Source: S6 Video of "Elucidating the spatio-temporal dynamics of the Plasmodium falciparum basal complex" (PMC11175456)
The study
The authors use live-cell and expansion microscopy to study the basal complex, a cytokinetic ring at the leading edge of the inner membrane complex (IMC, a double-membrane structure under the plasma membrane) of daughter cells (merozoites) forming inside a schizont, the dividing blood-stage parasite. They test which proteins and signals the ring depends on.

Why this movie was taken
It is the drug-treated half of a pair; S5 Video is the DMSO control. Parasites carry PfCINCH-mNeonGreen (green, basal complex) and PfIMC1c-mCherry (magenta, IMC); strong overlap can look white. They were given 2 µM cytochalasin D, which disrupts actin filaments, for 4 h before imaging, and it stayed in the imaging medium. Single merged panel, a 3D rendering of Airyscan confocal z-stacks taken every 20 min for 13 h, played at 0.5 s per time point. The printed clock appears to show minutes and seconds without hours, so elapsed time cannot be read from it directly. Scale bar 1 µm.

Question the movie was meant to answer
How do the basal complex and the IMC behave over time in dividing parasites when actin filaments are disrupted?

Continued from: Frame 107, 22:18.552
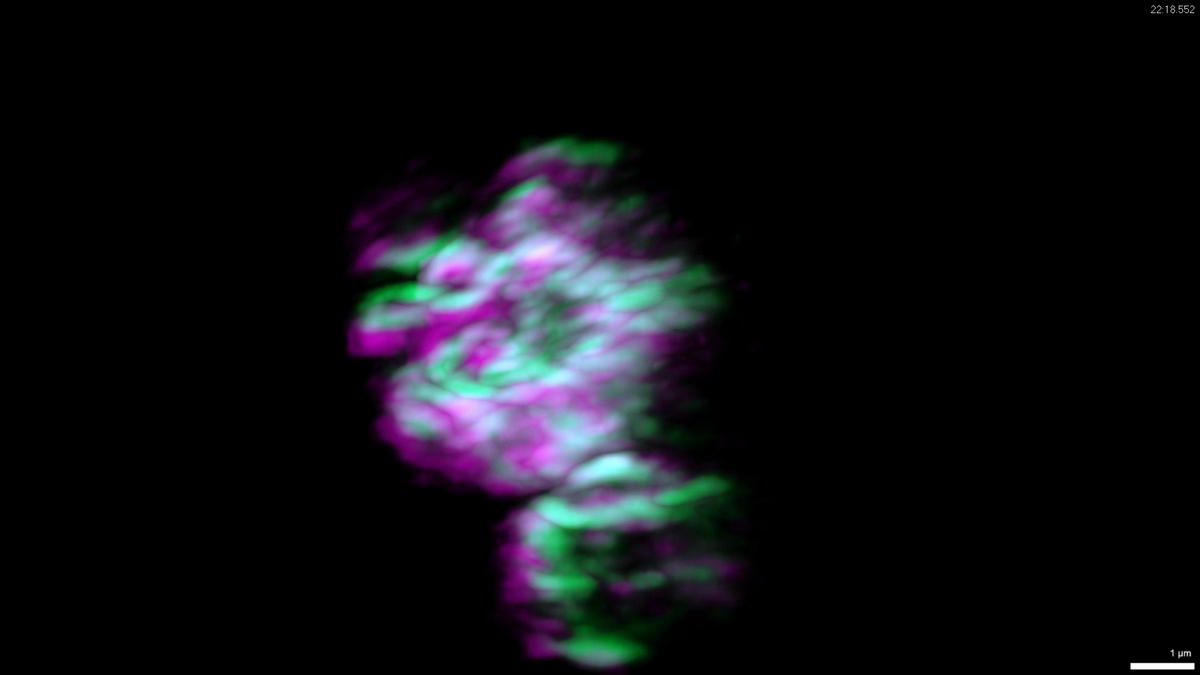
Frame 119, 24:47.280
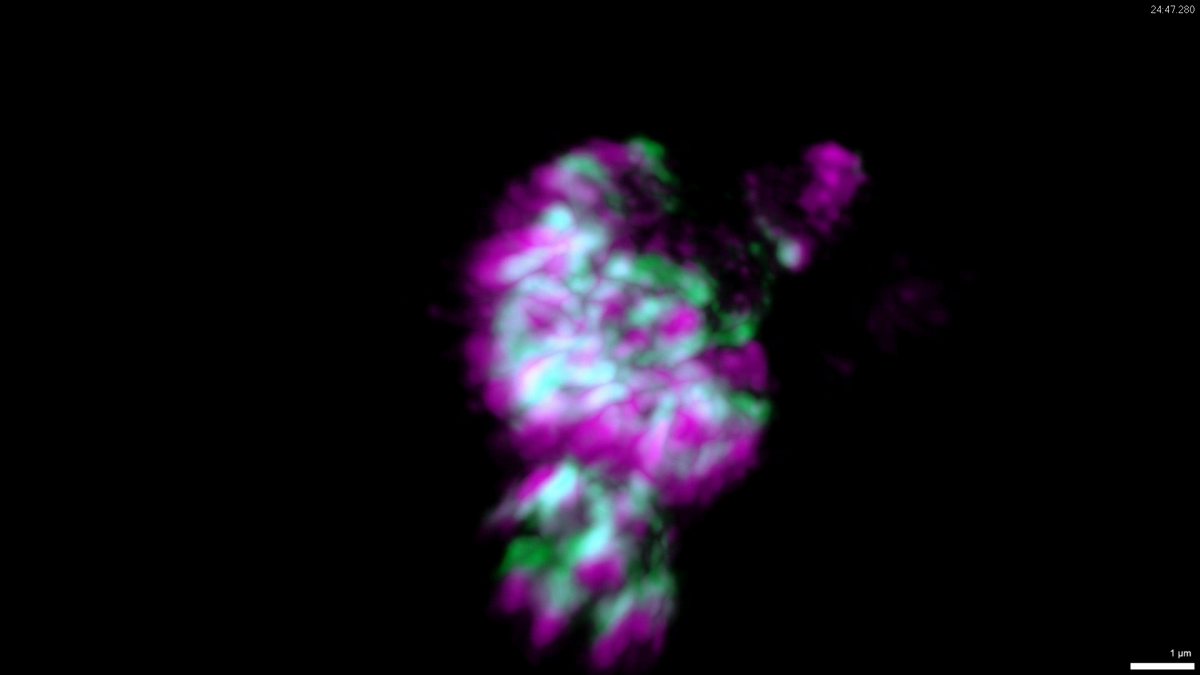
The daughters' IMCs now stand out as broad PfIMC1c domains, nominally 160 min into the movie. PfIMC1c surrounds much of the schizont, and in the lower cluster it forms finger-like tips beyond PfCINCH. This fits daughters with their IMCs pointing outward and basal ends inward, so the earlier one-sided offset is probably partly anatomy, not just channel misregistration. PfIMC1c gains about another sixth when the time point switches, while PfCINCH changes little.

The viewpoint turns through edge-on toward the schizont's far side. At the switch itself the PfCINCH bands along the right margin persist with small shifts; faint speckles take over that margin mainly as the view turns, so loss of basal complexes is not shown. A PfIMC1c-rich body about 1 µm wide does appear at the switch, beyond that margin. Its sudden arrival favours a daughter or fragment moving into the imaged volume, from this schizont or a neighbour; egress is not shown. A compact PfCINCH spot nearby could be a small or contracted ring, or one seen edge-on.

At least one central ring still looks open around PfIMC1c, at about 1 µm or more. Others are crowded into spots and bands, so their closure cannot be judged, but a uniform contraction in cytochalasin D is still not evident.

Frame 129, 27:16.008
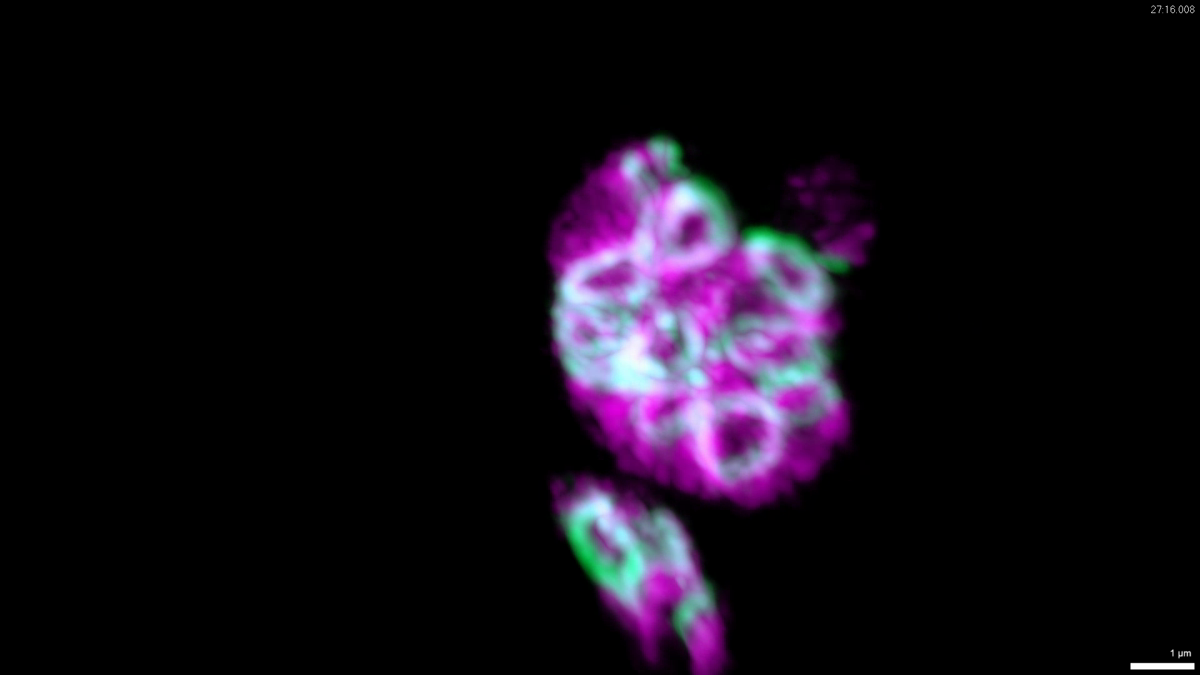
The daughters' basal complexes remain wide open, nominally 3 h into the movie and at least 7 h into cytochalasin D. The view had already swung through edge-on to the schizont's far side, where an open lower PfCINCH ring came into sight. It is still about 1.4 µm across now, so this daughter shows no constriction. A narrow ring near the schizont's top has rounded to about 1 µm, probably by tilting.

On the right, an edge-on PfCINCH band with PfIMC1c beneath it becomes an oval ring close against its neighbours. It is probably the former left-edge ring seen from behind, again turning through edge-on, so these daughters still shift and re-pack without losing their rings. The separate PfIMC1c body beyond them has dimmed, probably by leaving the imaged depth.

PfIMC1c lines the rings and skirts the schizont's lower margin, so rings and IMC remain associated. In the lower cluster a large oval ring also stays open. Rings held open this long do not by themselves show a block: in the DMSO control, too, they stay open for hours while PfIMC1c builds up.

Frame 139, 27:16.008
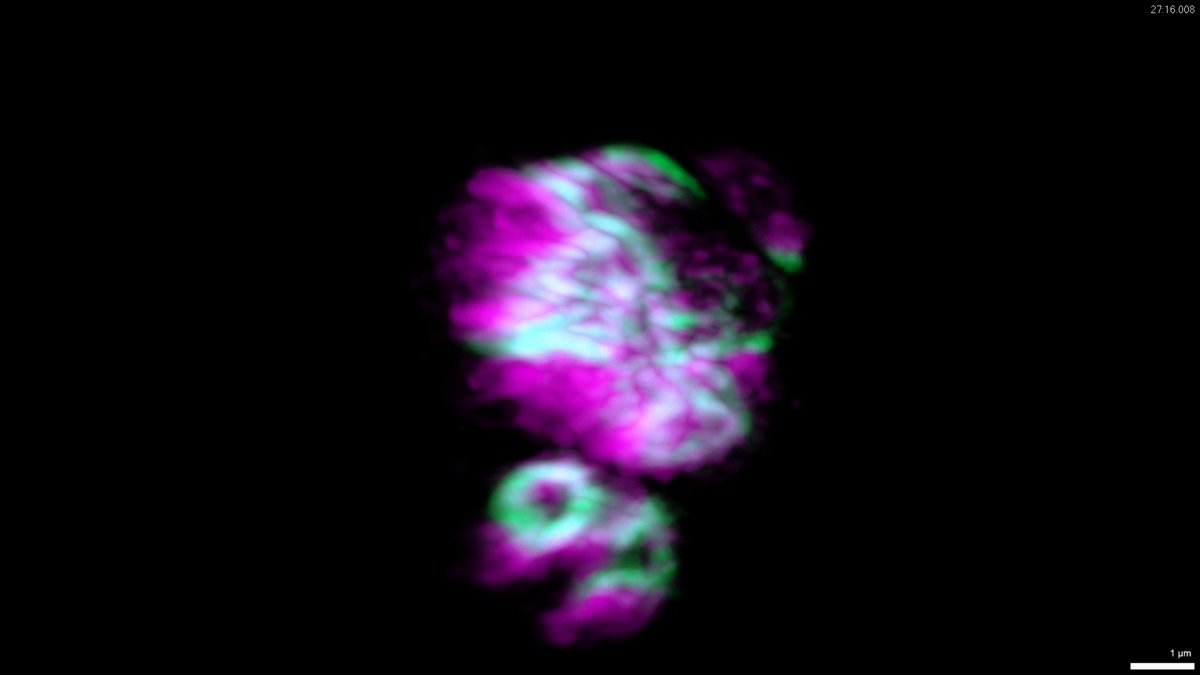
The schizont made no visible progress: the clock is unchanged and the parasites turn together, so this is still the same time point. The turn does strengthen the evidence for open bases in the lower cluster, where the narrow oval becomes a nearly circular PfCINCH ring about 1.5 µm across, with a second, less complete ring beside it. PfIMC1c extends from both to the same side, as expected if each IMC forms a sleeve behind its basal complex. In the main schizont it likewise projects outward from the PfCINCH bands, though blur along the optical axis exaggerates its length and hides whether those rings are open.

The separate PfIMC1c body carries a small PfCINCH patch at one end, so it is probably a daughter; the patch could be a contracted ring or one seen edge-on. Before the large turn, a slight change of angle also revealed a smaller PfCINCH ring around a spot near the schizont's centre. That could be overlapping rings or one partly constricted daughter, so contraction of an individual ring cannot be excluded.

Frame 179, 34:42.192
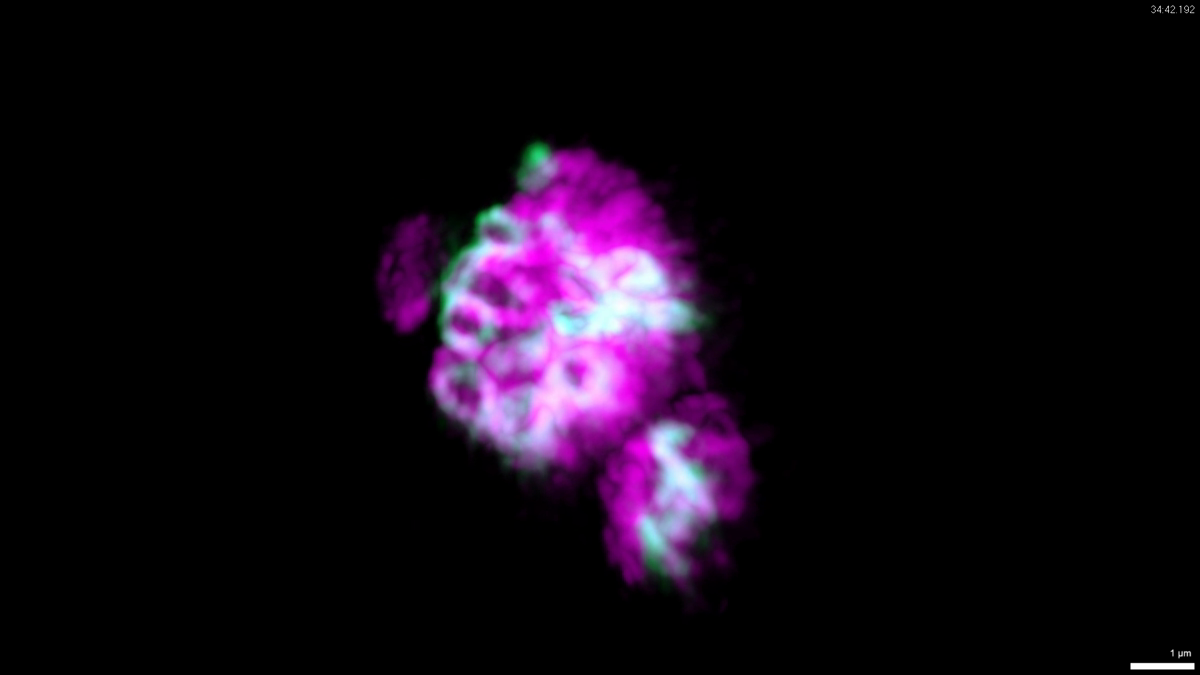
At least five daughters in the main schizont still have open bases, nominally 4 h into the movie and at least 8 h into cytochalasin D. The viewpoint swings on through edge-on to the opposite face, bringing PfCINCH rings about 0.7–1 µm across into view; these need not be the wider rings measured from the other side. Most keep their places and openings over the next two time points, with PfIMC1c lining them. Their neighbourhood is not static, however. The low central ring's opening narrows somewhat, and a small PfCINCH ring near the middle merges into a bright mass; limited constriction of single daughters or tilt and crowding could explain either.

In the lower cluster, scattered PfCINCH bands gather into a central streak flanked by PfIMC1c. Its daughters' basal ends are probably drawing together or overlapping edge-on, so closure there cannot be judged.

The separate body loses its PfCINCH patch but keeps PfIMC1c. The patch may have moved out of depth or turned away, or PfCINCH may have been lost after division; one view cannot tell.

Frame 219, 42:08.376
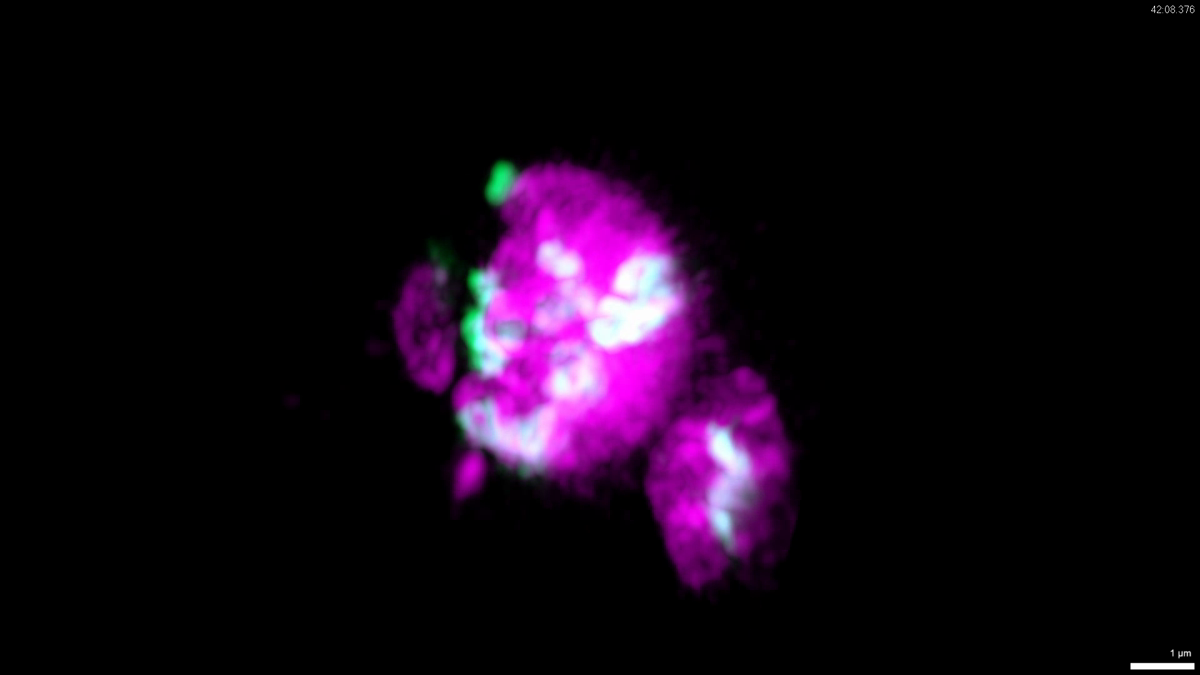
The daughters' basal complexes now appear to be constricting, nominally between 4 and 5 h into the movie, at least 9 h into cytochalasin D by the end. Over three successive time points, PfCINCH rings in several parts of the schizont become smaller. The lower-left ring falls from about 1 µm to roughly 0.6 µm, the low central ring's opening nearly fills, and those along the left side shrink to a chain of small rings and spots. The viewpoint turns only slightly, and tilt should preserve a ring's long axis, so shared contraction is the better explanation, although some spots could still be edge-on rings.

Contraction can therefore probably proceed with actin filaments disrupted, by some other driver or residual actin. In the DMSO control, rings shrink in the same gradual way, so the shrinkage itself is not peculiar to drugged parasites.

PfIMC1c forms a broad domain around the shrinking rings, but its rise has nearly levelled off, so its build-up mostly came before contraction. In the lower cluster, PfCINCH narrows to a central line flanked by PfIMC1c, consistent with bases closing toward a shared centre. Complete closure and separation are not shown.

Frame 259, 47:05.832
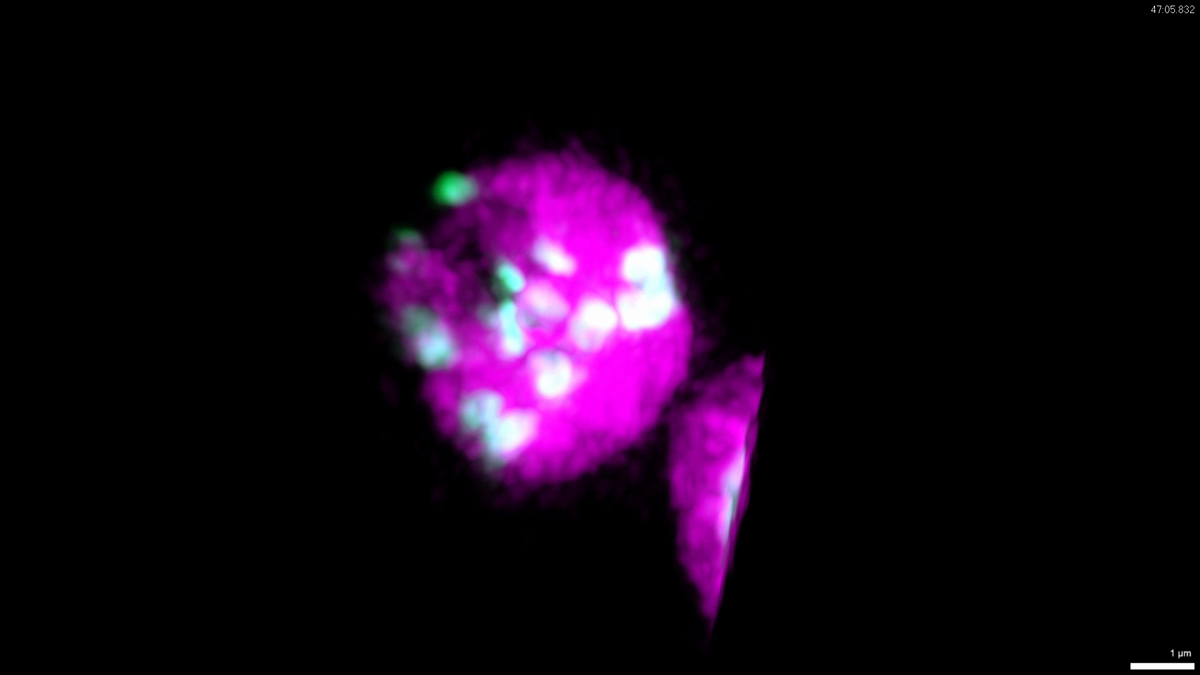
The basal complexes continue to constrict, nominally 5 h 40 min into the movie and nearly 10 h or more into cytochalasin D. Over two time points, with the view almost fixed, the low central PfCINCH ring loses most of its opening and becomes a compact body about 0.7 µm wide, and the lower-left rings condense too. The viewpoint then turns, and the elongated bands on the schizont's right separate into compact bodies well below the original 1 µm width. Edge-on rings should have reopened as wide ovals, so this strengthens the case for real, shared contraction.

Some bodies still have dim centres, and saturated PfCINCH signal could hide small openings in others, so closure is probably incomplete or just below resolution. PfIMC1c surrounds them as a broad, nearly continuous domain, in which individual daughters, and so their separation, cannot be resolved.

In the lower cluster, PfCINCH shortened toward the centre before the turn, consistent with the same process, but the rendered volume's edge now cuts through this cluster.

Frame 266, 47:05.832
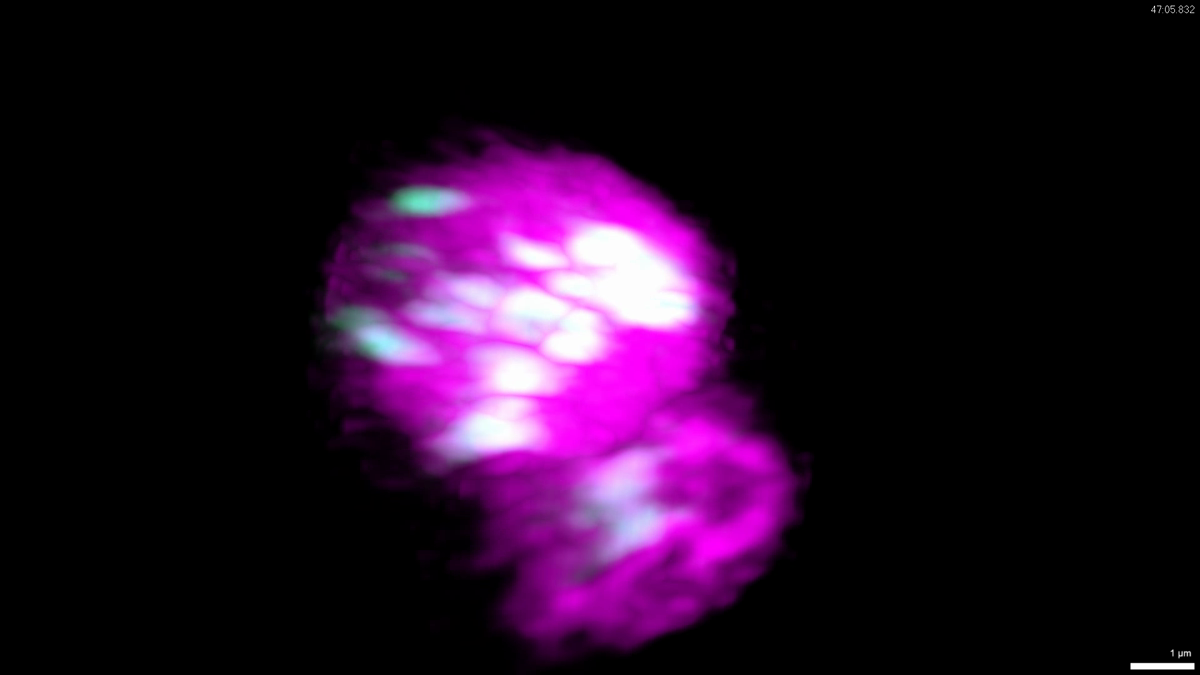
The schizont did not visibly progress: the clock is unchanged and the parasites turn as one body, so this is the same time point. The turn does open the lower cluster to view. Its PfCINCH, seen edge-on as a thin streak before, is a compact group of patches near the cluster's centre, with PfIMC1c around it. None of the wide rings seen there earlier, up to about 1.5 µm, is visible, which supports constriction there too, with the daughters' bases gathered around a shared centre. A pocket poor in PfIMC1c beside the patches could be a daughter's interior or a gap between daughters, and the cut through this cluster may hide other rings.

In the main schizont, the compact basal complexes remain separate and none reopens as a wide ring. They lengthen in parallel as the view becomes oblique, which is axial blur and not PfCINCH spreading. The blur also hides their centres, so complete closure remains unproven.

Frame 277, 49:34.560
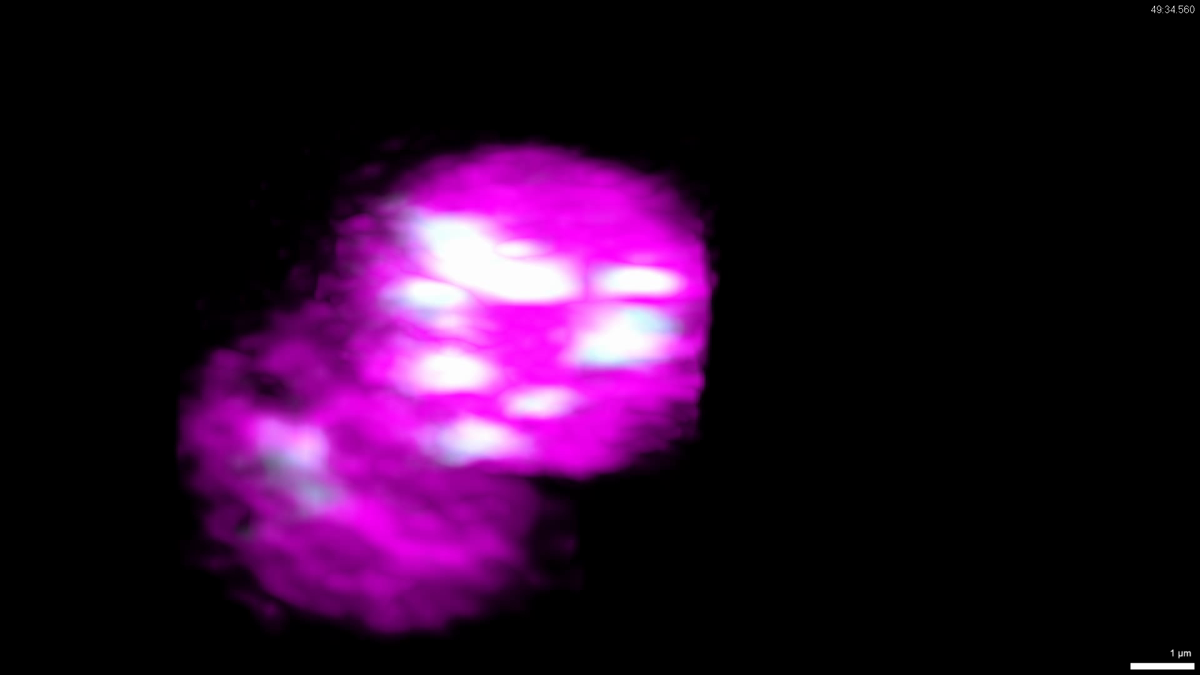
The basal complexes stay condensed one time point later, nominally 6 h into the movie and at least 10 h into cytochalasin D, so the contraction has not reversed. As the viewpoint swings on, the main schizont's PfCINCH bodies remain compact, about 0.4–0.7 µm across their short axis, and their lengthening in one shared direction is still axial blur. None opens as a wide ring. The larger patch on the right has PfCINCH-rich margins, so it could be overlapping neighbours or a ring that is not fully closed.

The daughters also re-pack slightly: when the time point switches, an outlying PfCINCH spot disappears and its neighbours shift. Because that spot lay beside the cut edge of the rendered volume, it probably moved out of it, and PfCINCH loss need not be involved.

The lower cluster keeps a small, central PfCINCH group inside a broad PfIMC1c domain, consistent with bases still gathered together. PfIMC1c shows no clear gaps between individual daughters, so separation is unproven.

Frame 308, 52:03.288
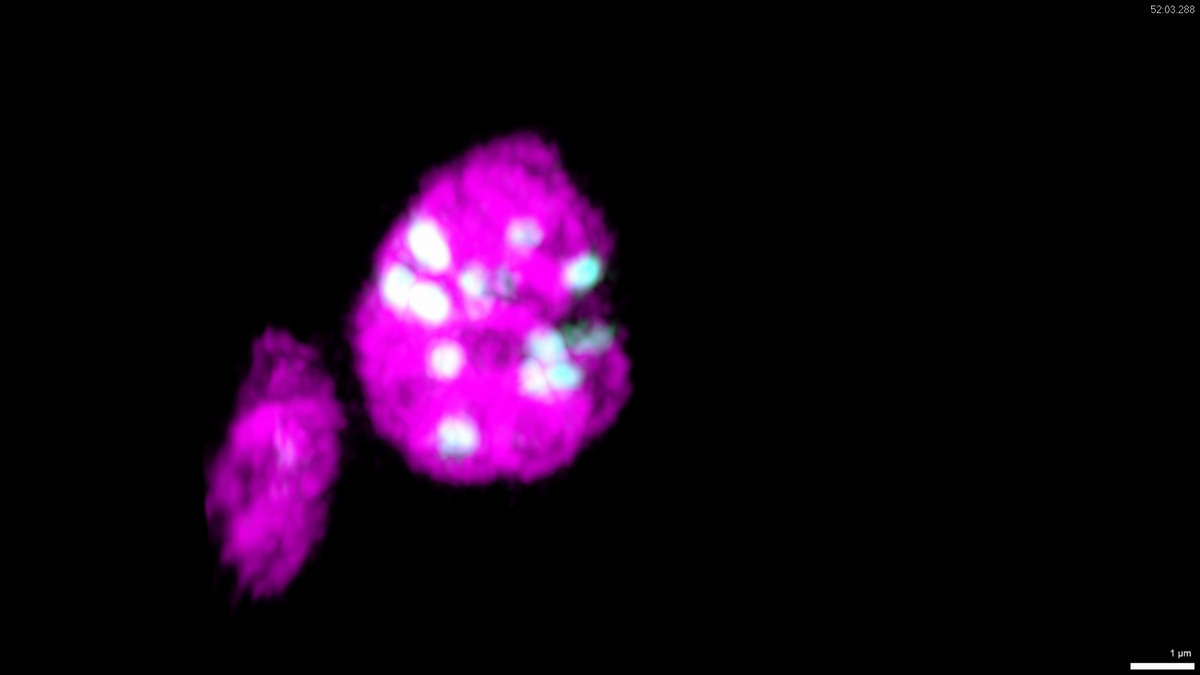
The main schizont's basal complexes have constricted to compact bodies and stay that way, nominally 6 h 20 min into the movie and at least 10 h into cytochalasin D. The viewpoint has swung through edge-on to the opposite face, again with little axial blur, and still reveals no wide PfCINCH rings, only bodies mostly 0.5–0.8 µm across, compared with about 1 µm rings earlier. Finding this from both sides is the strongest evidence yet for shared contraction despite disrupted actin, though openings too small to resolve, or masked by saturated signal, may remain.

The compact basal ends stay scattered across most of the PfIMC1c domain. In the DMSO control they gather into one central group with PfIMC1c around it, so disrupted actin may impair the gathering of daughters more than ring contraction; one schizont each, seen from few angles, makes this tentative.

At the new time point the daughters also re-pack. A bright PfCINCH mass at the upper left resolves into three adjacent bodies, so it was probably crowded neighbours, and the row along the right margin rearranges into a tight group with a dim patch. PfIMC1c is otherwise continuous, so separation remains unproven.

In the lower cluster, the PfCINCH streak fades while PfIMC1c persists; movement out of depth or PfCINCH loss after division could explain this.

